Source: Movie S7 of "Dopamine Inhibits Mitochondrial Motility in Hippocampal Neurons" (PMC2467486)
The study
The authors grow hippocampal neurons from E18 rat embryos, label their mitochondria with a fluorescent protein, film them in axons, and test how dopamine and drugs acting on its D1 and D2 receptors affect their movement.

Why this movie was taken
It is the pre-drug half of a paired recording; the same culture was later given haloperidol (10 µM), a D2 receptor antagonist. No drug is present here. Mitochondria carry MitoEYFP (shown green), delivered by lentivirus. Widefield fluorescence, 63× oil objective, neurons at 17–21 days in culture, 37°C. The paper's imaged axon segments were about 50–80 µm long, about 100–150 µm from the cell body. Single panel; the two blue lines are not explained. Frames were normally taken every 30 s. The caption says two hours, but the printed clock reads 00:00:00 in the first frame and 01:09:25 in the last usable one. No scale bar; the side facing the cell body is not marked.

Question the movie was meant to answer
Before any drug, which mitochondria in this axon segment stay in place, move back and forth or travel along it, and how far and in which direction?

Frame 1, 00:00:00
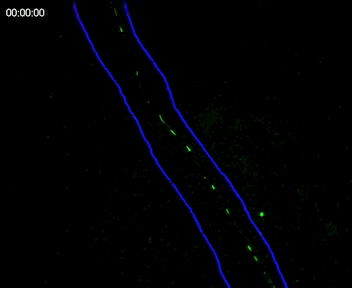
Hippocampal axons depend on mitochondria spread along their length, where they supply ATP and buffer calcium far from the cell body. In axons generally, kinesin-1, coupled through Miro and TRAK adaptors, carries mitochondria outward along microtubules, and dynein brings them back. Anchors such as syntaphilin hold many in place, often near synapses, so at any time most mature axonal mitochondria are parked and a minority travel. The experiment asks whether dopamine receptor signalling shifts that balance. This drug-free recording sets the axon's own baseline before haloperidol blocks its D2 receptors.

At the start, this axon holds roughly a dozen separate mitochondria in single file, marked by MitoEYFP; the axon between them gives too little signal to show here. Most are short rods aligned with the axon, as expected for organelles confined in a thin process along parallel microtubules. One near the middle is longer and thinner, with a faint tail reaching toward its neighbour; it could be a single stretched mitochondrion or two close together. Faint dots between the rods are probably small or out-of-focus mitochondria. The bright round body outside the row probably does not belong to this axon. The flanking lines probably mark the analysed region, not the membrane. One frame cannot separate anchored from moving mitochondria, or show which way the cell body lies.

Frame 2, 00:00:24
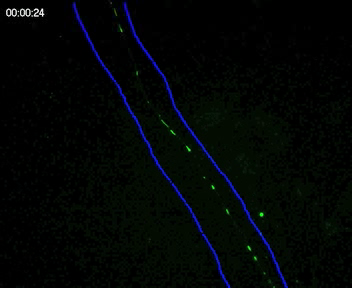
The long, thin mitochondrion near the middle has probably begun to move along the axon while its neighbours stay parked. Its bright body now lies about half its own length closer to the next mitochondrion, filling the stretch where the faint tail was, and leaves only a weak spot at its former rear end. A motor pulling the organelle along a microtubule would explain this, but the mitochondrion may instead be stretching or shifting its mass while its rear stays tethered. Whether kinesin or dynein is pulling cannot be told, because the cell body's side is unknown.

The other distinct rods keep their places, as expected if most are anchored or lack engaged motors, though 24 seconds cannot separate a short pause from lasting docking.

A faint continuous thread now links the mitochondria, probably the axon itself carrying a little unimported EYFP, seen because the whole image is brighter.

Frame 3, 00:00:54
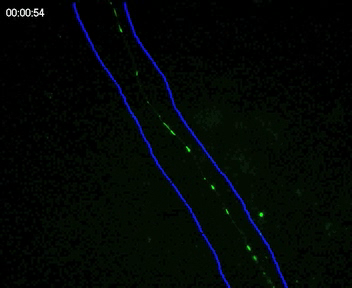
The moving mitochondrion near the middle has now reached its parked neighbour: the gap between them has closed and they form one almost continuous rod. Its rear end has advanced in the same direction as before while the neighbour's far end has stayed put, which favours transport of the whole organelle over stretching from a tethered rear. The weak spot behind it did not follow, so it is probably a separate small mitochondrion.

If this segment is 50–80 µm long, the advance is only about a micron or less in 30 s, well below typical motor speeds in axons. The motors probably worked for only part of the interval, or against drag or an anchor.

Contact does not prove fusion. The neighbour still looks thicker and brighter, so there is no sign that their matrix contents have mixed, and light microscopy cannot separate touching from overlapping organelles. The other distinct rods remain parked.

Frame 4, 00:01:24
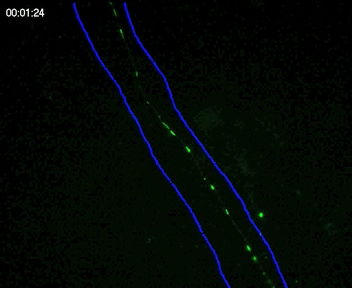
The mover in the middle of the axon has stalled beside its neighbour, and a narrow dim break again separates the two, with the mover's rear perhaps slightly back. They probably touched or overlapped without fusing, although a tight constriction within one joined organelle would look similar. The motors may have disengaged, or the parked neighbour may have blocked the way; one interval cannot tell.

A second mitochondrion, near the upper end of the segment, has probably started to move. The bright spot in the lower of the two rods there stays put, while a dimmer, slimmer length now projects beyond it in the direction the first mover took and the tail on its other side has drawn in. A mobile mitochondrion sliding past a parked one that it overlaps would look like this, though one organelle shifting or stretching could also contribute. The shift is roughly a micron if the segment is 50–80 µm long, so this too looks like a brief or interrupted run.

The remaining distinct rods hold position, which supports a mostly parked population with a few mitochondria making short, stop-and-go moves before any drug.

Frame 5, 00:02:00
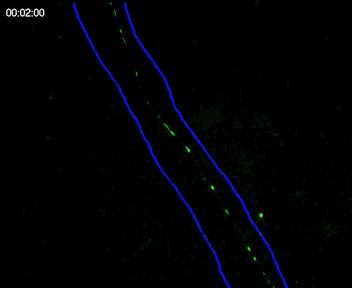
The second mover, near the upper end of the segment, is still travelling along the axon in the direction it took before. A slim rod now lies clear ahead of the small spot that stayed behind, and its leading tip has advanced by roughly another micron if the segment is 50–80 µm long. A motor has probably pulled a mobile mitochondrion clear of a parked one that it overlapped. Fission, or a single organelle stretched thin with its rear anchored, could look the same.

In the middle, the first mover remains against its neighbour with little net progress. The break between them is fainter, but that alone does not show fusion. The other distinct rods stay put, so most of this axon's mitochondria remain parked. The thread has faded with the overall image, so its loss says nothing about the axon.

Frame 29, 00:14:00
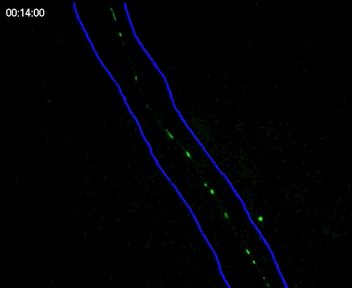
One mobile mitochondrion has turned round in this axon and another has passed two docked neighbours, so motors here change direction and do not stop at every parked organelle. Near the upper end, the slim second mover advanced until 00:02:24, then reversed. It slid back over the spot it had left and past the next rod, and left by the upper end at about 00:05.

In the middle, the first mover stayed against its neighbour for about five minutes. From 00:06 it went on past both middle rods, paused, and stopped at about 00:12 beside a parked mitochondrion, so the fainter member of this small pair is probably that same organelle. It covered about 11–17 µm if the segment is 50–80 µm long. The faint mitochondrion that had been there had already left toward the lower end at about 00:04. The small spot behind the first mover crept up to the upper middle rod. At 00:13:24 a bright small mitochondrion appears between upper rods for one frame only, probably crossing faster than 30 s sampling can follow.

The other distinct rods kept their places for 12 minutes, which points to lasting docking, perhaps by syntaphilin, which can stall kinesin and dynein alike in vitro [PMC10011603]. The row moved with the bright body outside it, so that common shift is drift.

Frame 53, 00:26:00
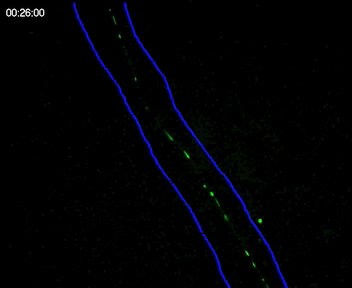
A mobile mitochondrion has entered at the lower end and travelled past parked ones toward the upper end, opposite to the first mover, so this axon carries traffic both ways before any drug. Axonal microtubules generally point plus-end-out, so dynein probably drives one direction and kinesin the other, though which is which remains unknown.

The slim traveller appeared at about 00:20, passed the two lower rods by 00:22, and paused for about a minute. In the last two minutes it reached the next parked mitochondrion, overlapped it, emerged on the other side and now lies close behind the bright spot of the small pair. That last stretch is roughly 5–8 µm, if the segment is 50–80 µm long. An average of about 0.05 µm/s is slow for motor transport, as expected from runs broken by pauses. The mitochondria it passed kept their places and much the same shapes, which favours passing over lasting fusion, though brief content exchange is possible.

The other distinct rods have held position apart from shared drift, strengthening the case for stable docking. Both members of the small pair stayed put too, so the first mover has probably docked there.

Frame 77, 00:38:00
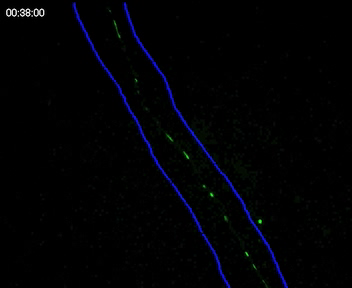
The slim traveller has carried on past the small pair, both middle rods and the small parked mitochondrion, and now lies among the docked ones near the upper end. It crossed the pair at about 00:27, the middle rods between 00:29 and 00:31, and the upper parked mitochondrion at about 00:33. Its path in this interval is about 31–49 µm if the segment is 50–80 µm long, at only 0.05–0.09 µm/s on average, so its motors probably engaged weakly or intermittently. Its pause at 00:26 was not lasting docking.

Since about 00:36 the gap between two docked mitochondria near the upper end has been filled by one slim, nearly continuous rod, steady for the last two minutes. The traveller has probably stopped there, touching or overlapping both; fusion would look the same.

A fainter mitochondrion came down from the upper end at about 00:31 and met the traveller near the upper parked mitochondrion at about 00:33. A faint dot later seen beyond suggests that the two passed each other.

The middle rods, the small pair and most mitochondria farther along keep their places, extending stable docking to 38 minutes.

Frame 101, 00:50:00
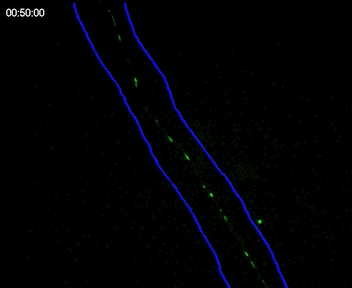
Fast mitochondria have now crossed almost the whole visible segment, showing that this axon sustains long motor-driven runs past docked organelles. From about 00:39 to 00:44:30 a bright, compact mitochondrion ran from the two lower rods to the upper end, about 45–75 µm if the segment is 50–80 µm long, or 0.14–0.22 µm/s. A second entered at the lower end at about 00:46:25 and ran the same way. In the last two minutes it went from just below the small pair past both middle rods and now overlaps the small parked mitochondrion near the upper end, which looks longer. That stretch is 23–37 µm at 0.2–0.3 µm/s, a speed expected of sustained motor transport. The mitochondria they passed stayed put, so docked mitochondria do not necessarily block a motor-driven one.

A smaller mitochondrion passed that same upper parked one in the opposite direction at a similar speed. The new dot below the small pair is probably this organelle, in which case it crossed the second runner near the middle rods. Kinesin probably drives one and dynein the other.

The gap near the upper end reopened at about 00:40, so the slim traveller there had probably paused beside its neighbours and moved on, although fusion then fission is possible. Most other mitochondria remain docked.

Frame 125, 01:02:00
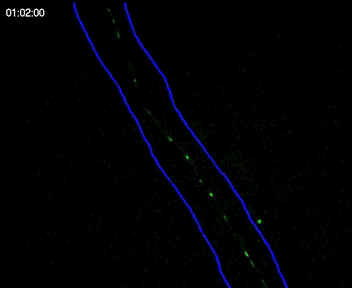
A docked mitochondrion has released after a long stay: the fainter member of the small pair, parked since about 00:12, began to creep toward the upper end at about 00:57–00:59. It now lies 1–2 µm farther from its partner if the segment is 50–80 µm long. The brighter partner stayed put, so this is not drift. This move is opposite to the one that probably brought it there, so docking is reversible and the direction of travel can change.

The fast traveller left by the upper end at about 00:51, and the small parked mitochondrion it had overlapped became a compact spot again, which favours temporary overlap over lasting fusion. As it passed, a slim rod near the upper end shrank to a small spot; part of it may have left with the traveller, or it may have contracted. The small dot below the pair moved on toward the lower end and was soon lost.

From about 00:57 a faint mitochondrion came down from the upper end, slowly passed the small parked one, and by 01:01 had slowed beside a faint static spot above the middle rods. In the last minute a new mitochondrion has entered at the lower end. The other docked mitochondria have held through the first hour.

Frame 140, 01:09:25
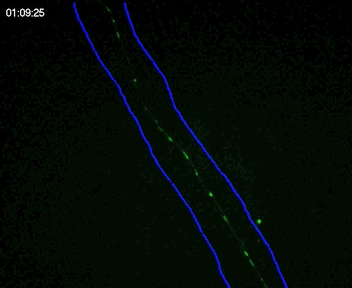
Another mitochondrion has run the length of the segment: the one that entered at the lower end at about 01:01:25 passed every docked rod and reached the upper end by about 01:08. It covered most of the segment at 0.12–0.20 µm/s if that is 50–80 µm long, and made a docked rod near the upper end look longer at 01:07:25 as it overlapped it. The docked mitochondria did not follow.

The fainter member of the small pair is working its way along in short steps. It has moved another 1–2 µm toward the middle rods, mostly between 01:05 and 01:07:25, then paused for two minutes while its brighter partner stayed docked, so motors are probably engaging only intermittently. The slim mitochondrion that came down from the upper end went on 3–5 µm and has sat beside the upper middle rod since about 01:04, probably a new docking or a long pause.

Over 69 minutes without drug, most mitochondria stayed docked while a minority stepped or ran in both directions. Haloperidol's effect would be judged against this baseline, though naming anterograde or retrograde transport requires knowing the cell body's side.

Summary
Hippocampal axons keep most mitochondria docked as local ATP sources and calcium buffers, while motors redistribute a minority. In other axons, kinesin-1 carries them outward, dynein returns them, and anchors such as syntaphilin hold them.

Here about eight distinct mitochondria kept their places for all 69 minutes. They shifted only with the bright body outside the axon, whose kymograph trace shows smooth drift, mostly in the first half hour. Meanwhile the minority was busy. Four mitochondria crossed nearly the whole segment toward the upper end, at 00:20–00:36, 00:39–00:44, 00:46–00:51 and 01:01–01:08; the first was slow and interrupted, the others ran at 0.12–0.25 µm/s if the segment is 50–80 µm long. Fainter or slower ones moved toward the lower end. The first mover stalled, passed both middle rods, and probably docked at about 00:12 as the fainter member of the small pair. It stayed about 45 minutes, then stepped back toward the upper end. The second mover reversed at about 00:02:30. Probably the docked mitochondria lack engaged motors or are anchored, while the travellers' motors engage, pause and sometimes switch.

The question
The movie answers it largely. Clearly docked from 00:00:00 to 01:09:25 are both middle rods, the brighter member of the pair, the rod below it, the two lower rods, and one small mitochondrion and one rod near the upper end. Four ran about 45–75 µm toward the upper end. Toward the lower end, the first mover and the faint mitochondrion originally beside the pair each went about 11–18 µm by 00:12, another probably ran at least 27–43 µm at 00:48–00:50, and a faint one came down about 13–21 µm at 00:57–01:04 and stopped by the upper middle rod. Back-and-forth movement is clear in the second mover, and probable in the first mover, which returned 2–4 µm after 00:57. Anterograde and retrograde cannot be assigned, distances rest on an assumed scale, and 30 s sampling can lose fast or faint mitochondria. The recording continues past the period described here. Haloperidol's effect is not tested here.

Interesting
1. Travellers passed several docked mitochondria without displacing them, and the brightest long runs all went toward the upper end. The axon may offer parallel microtubule tracks, or motors may switch tracks around obstacles. The passing is fairly certain; the mechanism is a guess, and the bias rests on four runs. Imaging microtubules with mitochondria at super-resolution, at one frame per second, with the cell body marked, would test both.

2. Mitochondria repeatedly touched or overlapped and then separated (00:00:54–00:07, 00:36–00:40, 00:50). One traveller filled a gap between two docked mitochondria for about four minutes before it reopened. This could be simple contact or brief fusion with content exchange. The separations are moderately sure, fusion unsure. Photoactivating matrix GFP in one mitochondrion and watching for transfer would decide, with Mfn2 or Opa1 knockdown as a control.

3. One mitochondrion probably arrived, docked beside a neighbour for about 45 minutes, then left in short steps the other way while the neighbour stayed. Docking may therefore be reversible, and set separately for each mitochondrion. Purified TRAK complexes moving toward the minus end with dynein exclude kinesin, and syntaphilin stalls both motors [PMC10011603], so a switch of engaged motor plus loss of an anchor is one guess. Co-imaging syntaphilin, a presynaptic marker and calcium would show whether departure follows anchor loss or a local activity change.

